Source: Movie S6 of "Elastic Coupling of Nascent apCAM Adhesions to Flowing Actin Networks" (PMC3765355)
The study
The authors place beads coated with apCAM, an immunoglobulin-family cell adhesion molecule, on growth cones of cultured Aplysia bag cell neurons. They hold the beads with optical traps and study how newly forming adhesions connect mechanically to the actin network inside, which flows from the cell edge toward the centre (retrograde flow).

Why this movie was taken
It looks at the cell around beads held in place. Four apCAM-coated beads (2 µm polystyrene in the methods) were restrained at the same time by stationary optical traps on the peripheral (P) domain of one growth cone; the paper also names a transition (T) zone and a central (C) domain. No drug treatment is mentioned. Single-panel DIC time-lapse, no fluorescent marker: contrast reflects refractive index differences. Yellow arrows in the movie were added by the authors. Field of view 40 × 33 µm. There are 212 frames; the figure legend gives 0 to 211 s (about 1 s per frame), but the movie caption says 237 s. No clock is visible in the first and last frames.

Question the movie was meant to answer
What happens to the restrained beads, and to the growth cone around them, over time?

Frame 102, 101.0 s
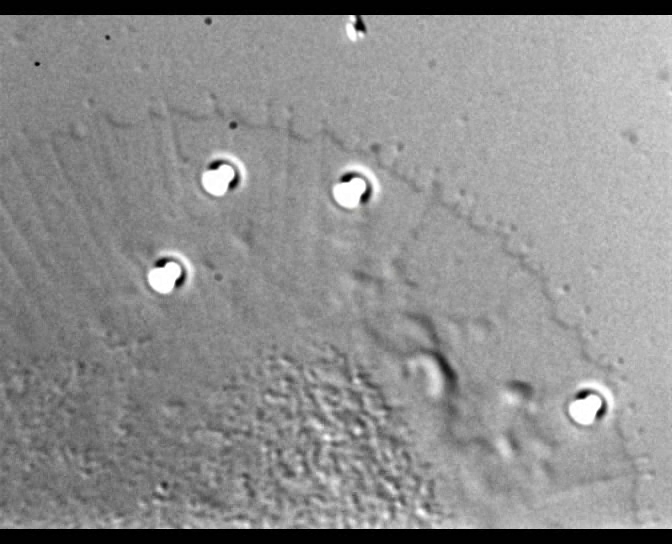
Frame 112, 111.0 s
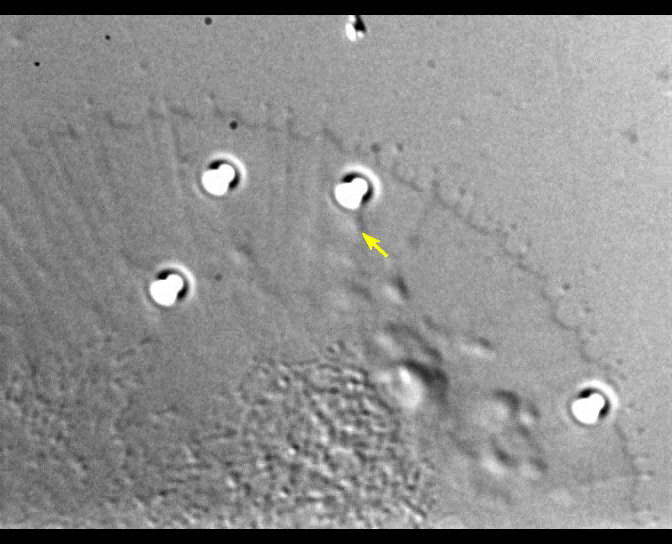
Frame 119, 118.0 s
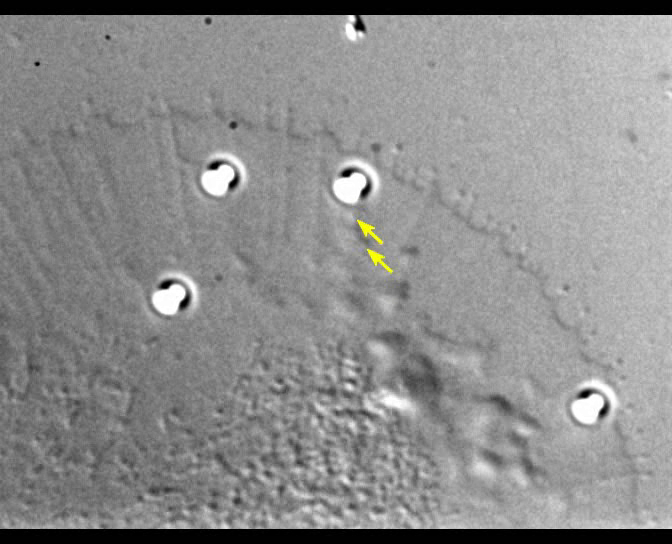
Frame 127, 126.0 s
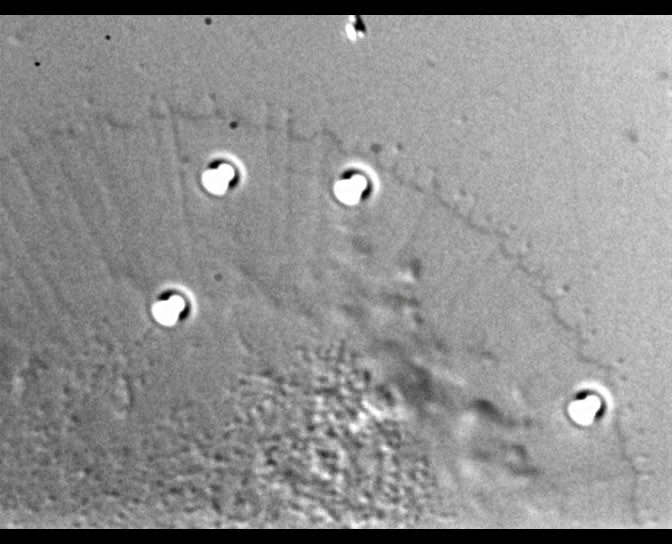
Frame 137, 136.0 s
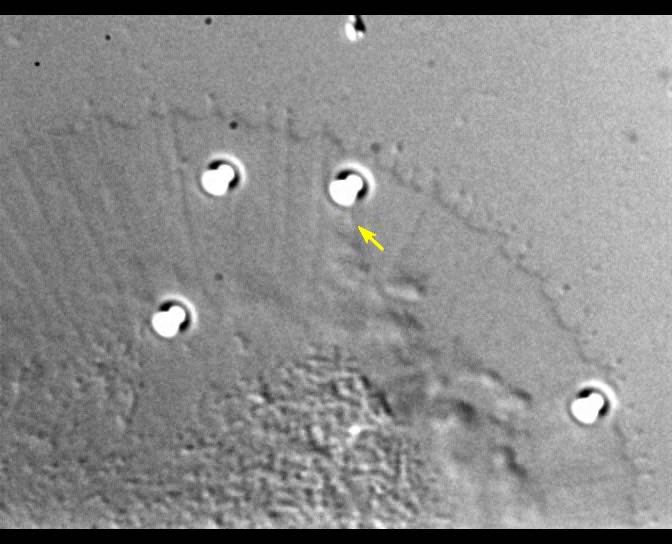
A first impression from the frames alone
The third bead's wake fills with a ladder of transverse ridges that feeds the ruffling zone. Seen: from about 108 to 138 s several short dark-bright bands are stacked between the third bead and the central domain, roughly 1.5-2 µm apart. No equally strong ladder lies central to the second bead or in the first bead's wake. A sharp ridge, later the hook, forms at the inner part of this column. Inference: with flow near 0.1 µm/s this spacing corresponds to about 15-20 s, similar to the shorter intervals between shedding events. The ladder could be a written record of load-and-fail cycles, and the shed material may seed the transition-zone folds. Passive buckling of the network at a preferred wavelength could give the same spacing without any help from the bead.

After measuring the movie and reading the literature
Stripes behind one trapped bead: two sources
Stripes drifting inward behind one trapped bead mostly trace back to that bead, but on screen they overlap with folds that form by themselves beside it, and the stripes are not timed to the moments when the bead springs back.

The test the reader's idea most needs, that stripes leave the bead when it springs back, came out against it. Over the whole movie, the stripes behind bead 3 lie 6.4-8.4 s from the nearest of 11 recoils, where chance gives 6.2 s (p 0.54-0.94). A late subset after 100 s looked paired when timed at 1.6 µm (p 0.09, 0.10 and below 0.02), but that window was chosen after looking. Timed at the bead edge, nine of ten versions gave p 0.32-0.85, and one gave 0.02. Labelled actin, the other test suggested, cannot be run: Movie S6 has none.

The stripes themselves are real. A growth cone's actin flows from the edge to the centre, and at 105-140 s three or four bands are stacked inward of bead 3, usually 1.6-1.9 µm apart, moving at 0.09-0.10 µm/s. Drift, repeated frames and drawn arrows do not explain them. After 100 s, 13 of 15 traces reach the bead's halo, representing about five distinct bands; over the whole movie 14 of 22. Behind bead 2 it is 1 of 8, and in four bead-free sectors 1 of 16.

Three results limit this. Bead 4 gives only 4 of 17 late traces. The bead-free column just right of bead 3 gives 2 of 5, and at equal distance from the edge it is as contrasted as the bead's wake. Movies S1 and S3 show no bead-rooted ladder, at lower sensitivity. So the claim holds for one bead in one cell.

The ladder is also not one structure. Flow carries bead 3's stripes down the left column. The right-hand rungs and later hook lie on a path from the edge 4.4 µm to the side, where folds strengthen with distance from the edge. The ruffling zone exists in the first frame, and the two columns are not coupled (p 0.28). Seeding by the bead is not supported. Departures are irregular, 7-39 s apart, with no fixed wavelength.

The source paper already shows the bead part: Fig. 6B covers 106-151 s, the text calls the structures bursts of local actin assembly, and Fig. 6C shows actin at bead 3 after fixation. The bead-free folds resemble the root buckling and intrapodia known in these cells. What is left is a two-source reading of the picture and a negative timing test. That each band is actin, and what triggers it, remains untested.

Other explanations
(a) Bands record recoils. The needed test came out null. Over the whole movie, emissions lie 6.4-8.4 s from the nearest of 11 recoils against 6.2 s expected (p 0.54-0.94, ten variants); earlier version p 0.32-0.61. A subset after 100 s, chosen after looking, gave p 0.09, 0.10 and <0.02 when times were read at 1.6 µm. Back-projected to the bead edge it gave p 0.02 on one line and 0.32-0.85 on nine (n 3-5 bands), with lag-free p 0.03 and 0.05 on two of ten. Continuous correlation: p 0.01 and 0.05 on one line of three, none for bead 4. About 7%.
(b) Passive folding of the network, bead not needed. For: bead-free T-zone spacing 2.0-2.3 µm and the strong right-hand column. Against: traces reach bead 3 far more often than in four other bead-free sectors. About 23% for the bead 3 column; favoured for the right column.
(c) The bead seeds the ruffling zone. Against: the zone is there at 0 s and away from the bead; no left-right column coupling (r 0.51 at 30 s, the limit of the lags tried, p 0.28). The left column does drift to the organelle border. About 5%.
(d) Drift, focus or arrow artefact: under 1%.

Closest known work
PMC3765355 (source, opened): same bands, bead and window, read as bursts of actin assembly. Left over here: the two-column split and the null recoil test. Its Introduction also mentions actin comet tails off restrained beads (ref 15) and its text cites de novo assembly near apCAM beads (ref 17); those two papers were not opened.
PMC3281045 (opened by keyword): Aplysia growth cones; filopodium roots buckle in the T zone and barbed ends associate with intrapodia. Same kind of structure as the bead-free folds; no trapped bead.
PMC6946565 and PMC5299216: search abstracts only, not opened; beads coupled to flow.

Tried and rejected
Recoil pairing; null for the whole movie, isolated low p values in small subsets. For bead 4 after 100 s one lag-free p of 0.00 (n=3) among six lines, others 0.12-0.65, not interpreted. Regular wavelength: none for bead 3. Left-right column coupling: none. Patch back-tracking sticks to static halo pixels, so birth times were dropped and only path directions used. One flow patch touching the bead gave a false upward velocity and was dropped. Automatic edge finding was unreliable for bead 2 (1.8-3.7 µm on three lines), so bead 2 is compared only by distance from the bead. S2 kymograph uninformative.

